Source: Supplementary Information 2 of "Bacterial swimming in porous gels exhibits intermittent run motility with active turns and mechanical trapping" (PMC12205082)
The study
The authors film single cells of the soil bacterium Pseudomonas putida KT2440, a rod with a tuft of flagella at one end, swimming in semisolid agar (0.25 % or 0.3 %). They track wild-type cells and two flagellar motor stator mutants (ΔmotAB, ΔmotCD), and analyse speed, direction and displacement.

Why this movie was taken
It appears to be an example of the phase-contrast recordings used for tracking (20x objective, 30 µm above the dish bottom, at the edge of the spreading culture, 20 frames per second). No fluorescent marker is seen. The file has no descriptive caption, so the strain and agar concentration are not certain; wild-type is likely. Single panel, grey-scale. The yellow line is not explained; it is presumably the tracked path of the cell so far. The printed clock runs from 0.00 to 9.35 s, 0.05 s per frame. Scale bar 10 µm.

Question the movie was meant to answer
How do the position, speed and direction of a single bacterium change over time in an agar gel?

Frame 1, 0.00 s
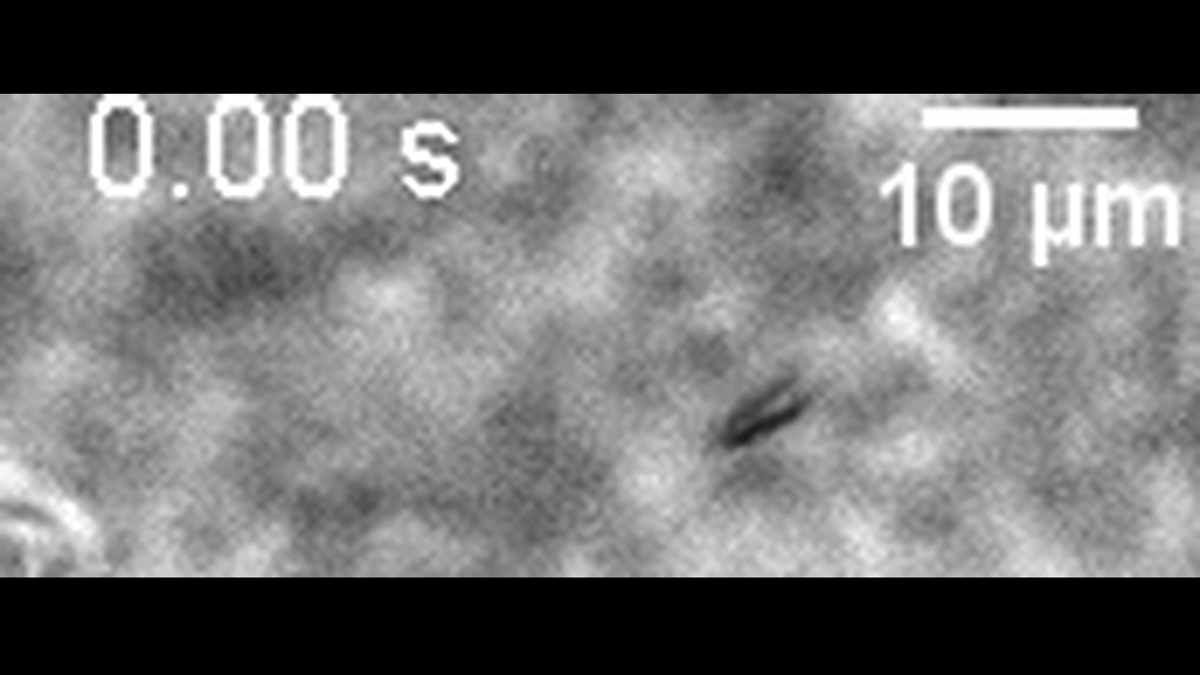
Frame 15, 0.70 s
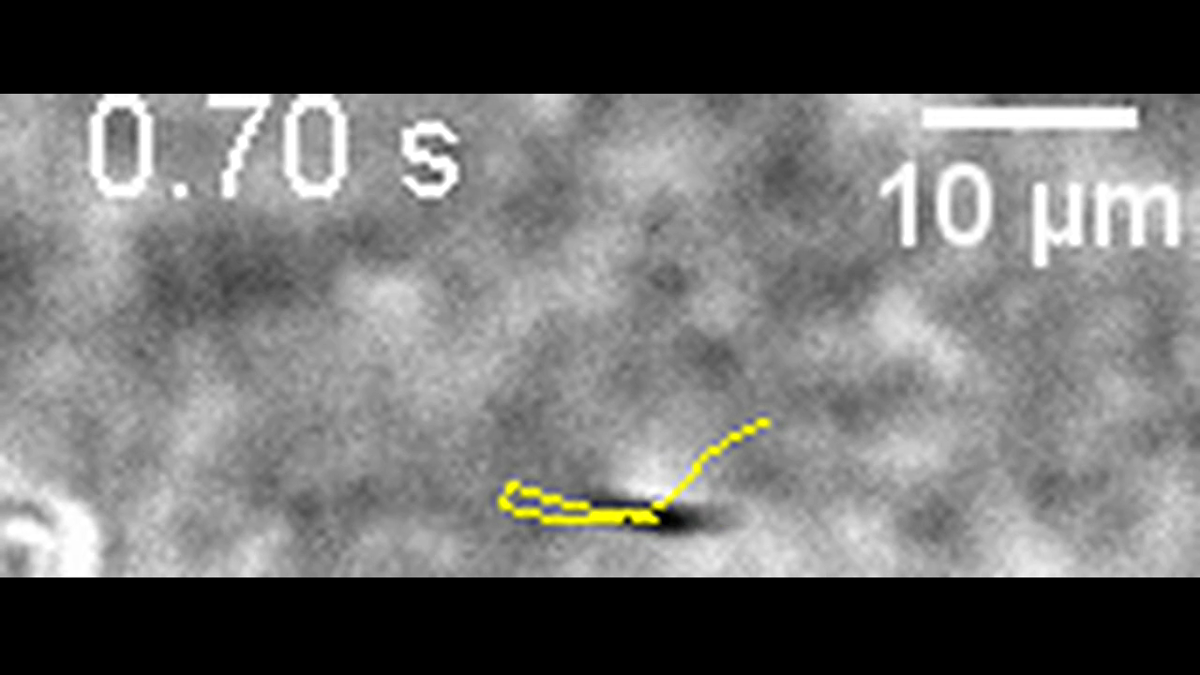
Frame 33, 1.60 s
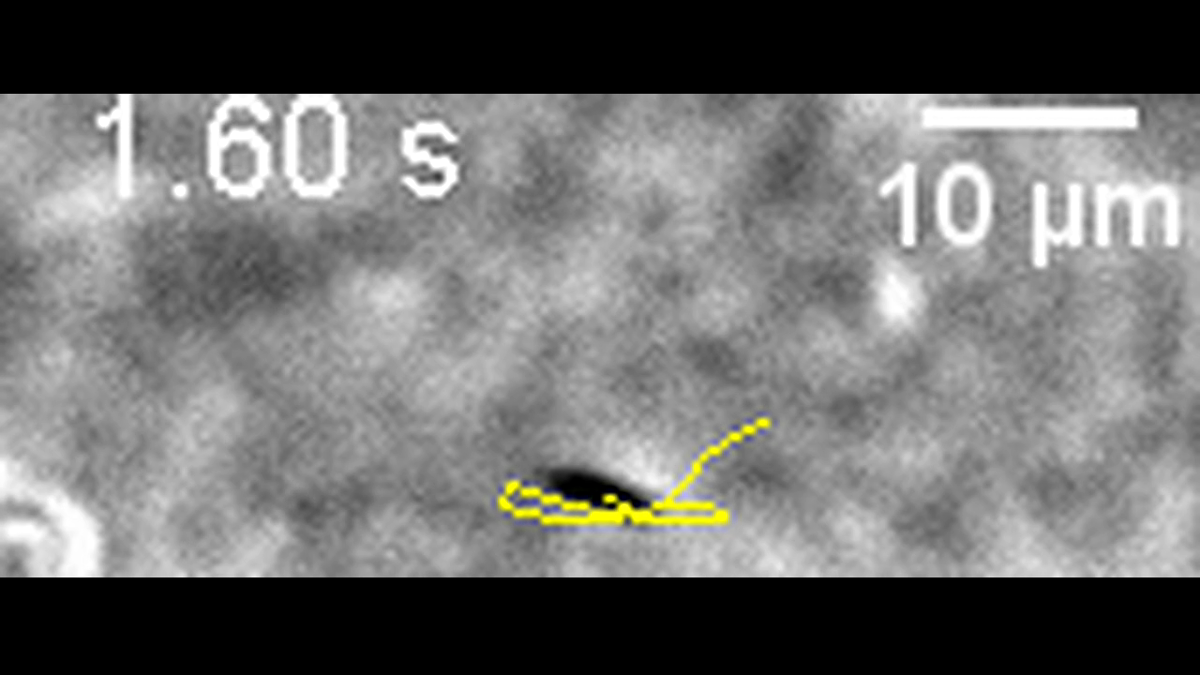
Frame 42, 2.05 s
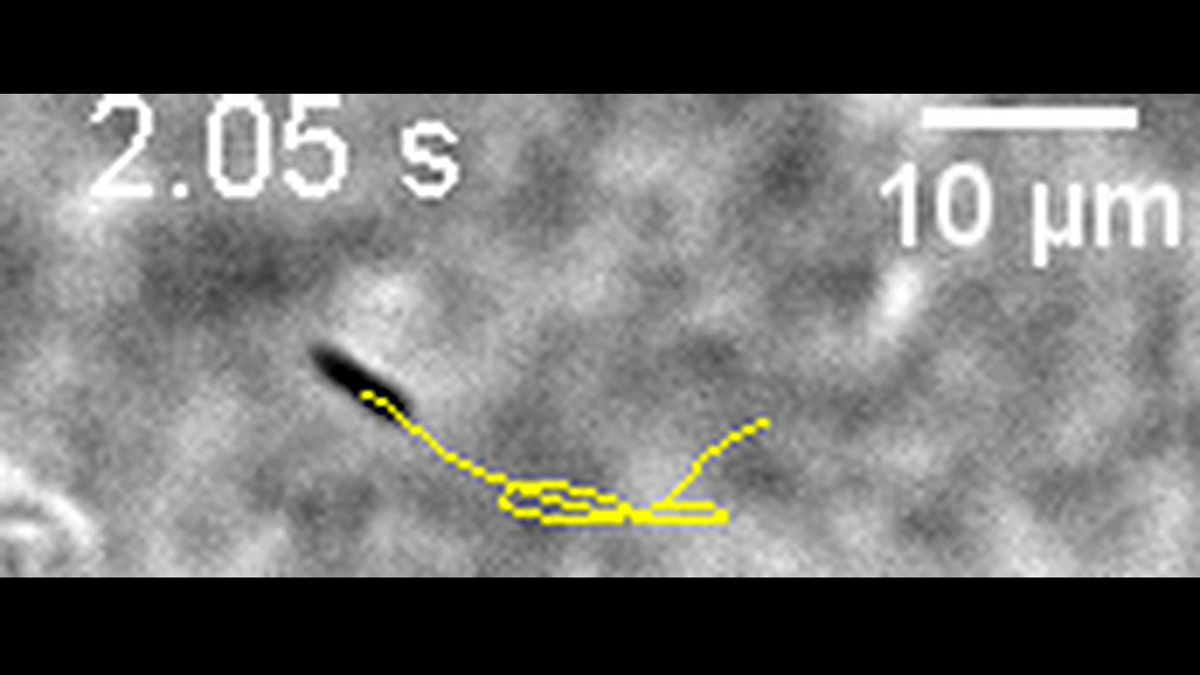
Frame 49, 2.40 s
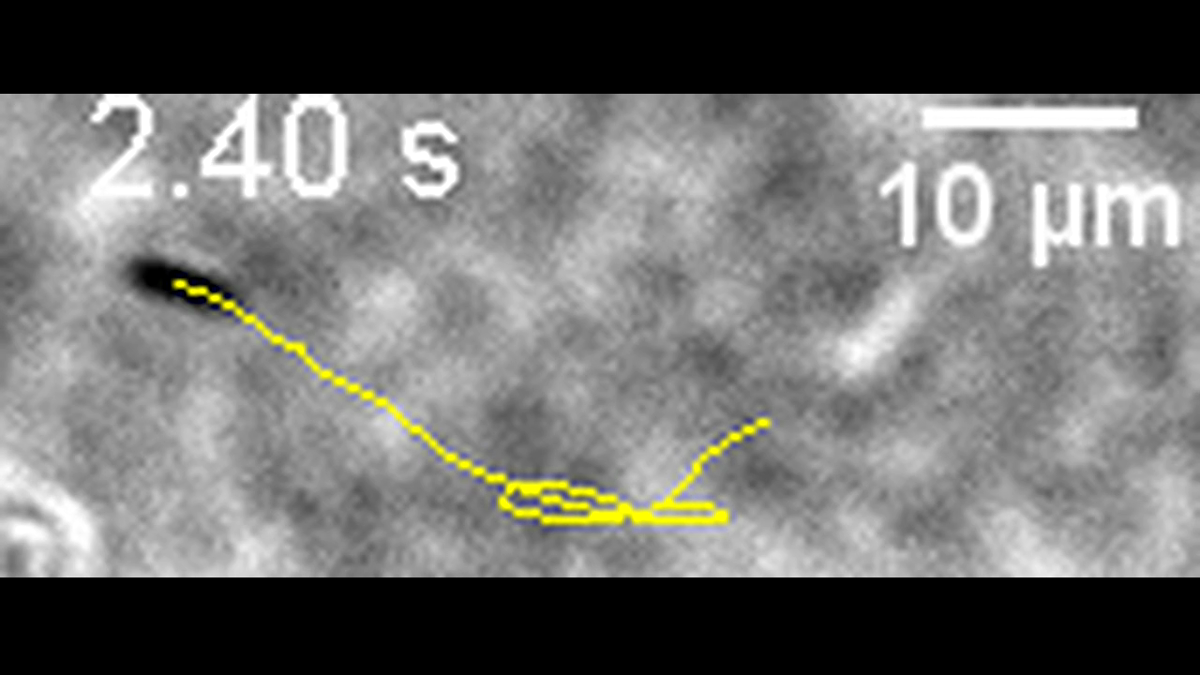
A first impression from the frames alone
On returning to its starting place, the cell takes up nearly the body axis it had there at the start. The cell comes back to within a few micrometres of its start by a different route. It slows there and turns from a shallow heading to an axis about 30° from the field's long axis, close to the roughly 35° axis seen in the first frame, though with the opposite pole leading. It then stalls. Inference: a fixed local structure, such as an oriented pore or fibre, may guide the rod the same way on separate visits, which is stronger evidence for steering by the gel than a single turn. One repeat visit could be coincidence, and depth on the two visits is unknown.

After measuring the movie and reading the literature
Matching tilt on a bacterium's return: probably coincidence
A bacterium in a gel came back near its starting place and stalled with about the same body tilt, but half a body length away, and such a match is common enough by chance in these movies that it does not show that the gel steered the cell.

What cannot be tested comes first. Steering by a fixed gel structure needs the two visits to be at one depth and a structure to be there. This movie has no depth calibration and shows no gel structure. The test that could be run, chance agreement with equal freedom to choose frames, went against the claim.

Seen, in one cell and one return: a bacterium in soft agar leaves its starting place and comes back 3.85 s later. Its axis is 28° in frame 1 and 28-30° while it stalls in frames 81-86, after braking from over 50 µm/s and turning from about 1°. The two bodies are nearly collinear, 0.78 µm apart sideways. Drift is negligible.

But the match lies 2.5-2.7 µm from the start. At the closest point, 0.46 µm, the axis is 14° off and the cell is still running. On the first visit it did not stall, and its axis moved between 28° and 47° in three frames. It looked pale and hollow then and solid black on return (core grey 76 against 2-9), which suggests another depth, though tilt is not excluded. Which pole leads is unknown.

How surprising is the match? Given the same windows, 38% of distant pairs in this movie match within 1°. At closest approach, 0 of 4 revisits here agree within 10°, and 1 of 9 new-route revisits across the five movies.

Some counts go the other way. Of those nine, 8 have a best match of 4° or less within 3 µm, where random windows reach 3° in 39-45% and 6° in 45-57% of draws; and 9 of all 26 revisits agree within 10°, against 11% for uniform axes. Most agreements come from SI5, where one cell shuttles in a lane, SI3 mixes two cells, and events are not independent. Local axis coherence is therefore possible but unproven, and my earlier control was too kind: retraced paths agree in 4 of 7 cases.

The source paper reports runs, trapping, leaving a trap by the way in and geometry-set run lengths, and back-and-forth swimming; Figs 1-5 do not compare axes at revisited places. The nearest other paper opened, on E. coli in hydrogel, already describes hops guided by pore geometry.

Verdict: the stall and axis match are real but displaced. Their cause is untested; chance alignment during ordinary run-and-trap swimming is most likely (about 60%, inference).

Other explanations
1) Same straight pore used in opposite senses (about 15%): for - near-collinear bodies, 0.78 µm offset, and the 8 of 9 result; against - different focus appearance, no stall on visit 1, path before frame 1 unseen. 2) Oriented structure extended in depth (about 5%): untested. 3) Active flagellar stop or turn (about 15%): short stall (~0.4 s) without lasting direction change fits the short events near 0° in Fig. 3B; flagella unseen. This explains the stall and not the match. 4) Drift, tracking or splice artefact (<3%): drift at most 0.2 µm, turn and stall visible in raw frames. 5) Hollow image from tilt and not depth: not excluded; blur alone is unlikely because the f92-170 cell is hollow while stalled.

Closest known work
Nearest: PMC6502825 (opened, passages): E. coli in jammed hydrogel, hops guided by pore geometry, trapped cells reorient until escape. Same: guidance by pore space. Differs: species, matrix; no between-visit axis comparison seen. PMC12205082 (source, opened): same movie and general behaviour. PMC13188907 (opened, passages): P. aeruginosa in soft agar with 3D tracking, run-reverse and pauses; has the depth information missing here. PMC5703839 (opened, passages): Salmonella in 0.3% agar, straight runs to dead ends, some escapes by reversal with body orientation kept. Left as new: only the unproven idea of axis agreement between separate visits. PMC13092526, PMC8648790, PMC9765564: listing only, not opened.

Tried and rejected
Corrections to my first version: (a) 'four other sub-µm revisits (18, 36, 37, 45°)' is now three clustered ones (45, 37, 36°), as f12/35 merges with f7/27, and f91/183 partly retraces its arrival (overlap 0.35). (b) 'SI5 agreement 0-6° on retraced paths' was selective: SI5 agrees in 7 of 16, and among the 7 revisits with arrival overlap of at least 0.9 in SI1, SI3 and SI5, 4 are within 10° (5, 0, 2, 5) and 3 are not (24, 13, 38). The measure thus does detect agreement, but is an imperfect positive control. Main-movie pairs under 1 µm: median difference 41° (20 pairs, not independent). Excluding start-return pairs, medians are 40, 30 and 20° at 0-1, 1-2 and 2-3 µm. No p-values: events are not independent. Drift rejected (a check stopped on a software argument). Absolute depth not measurable.

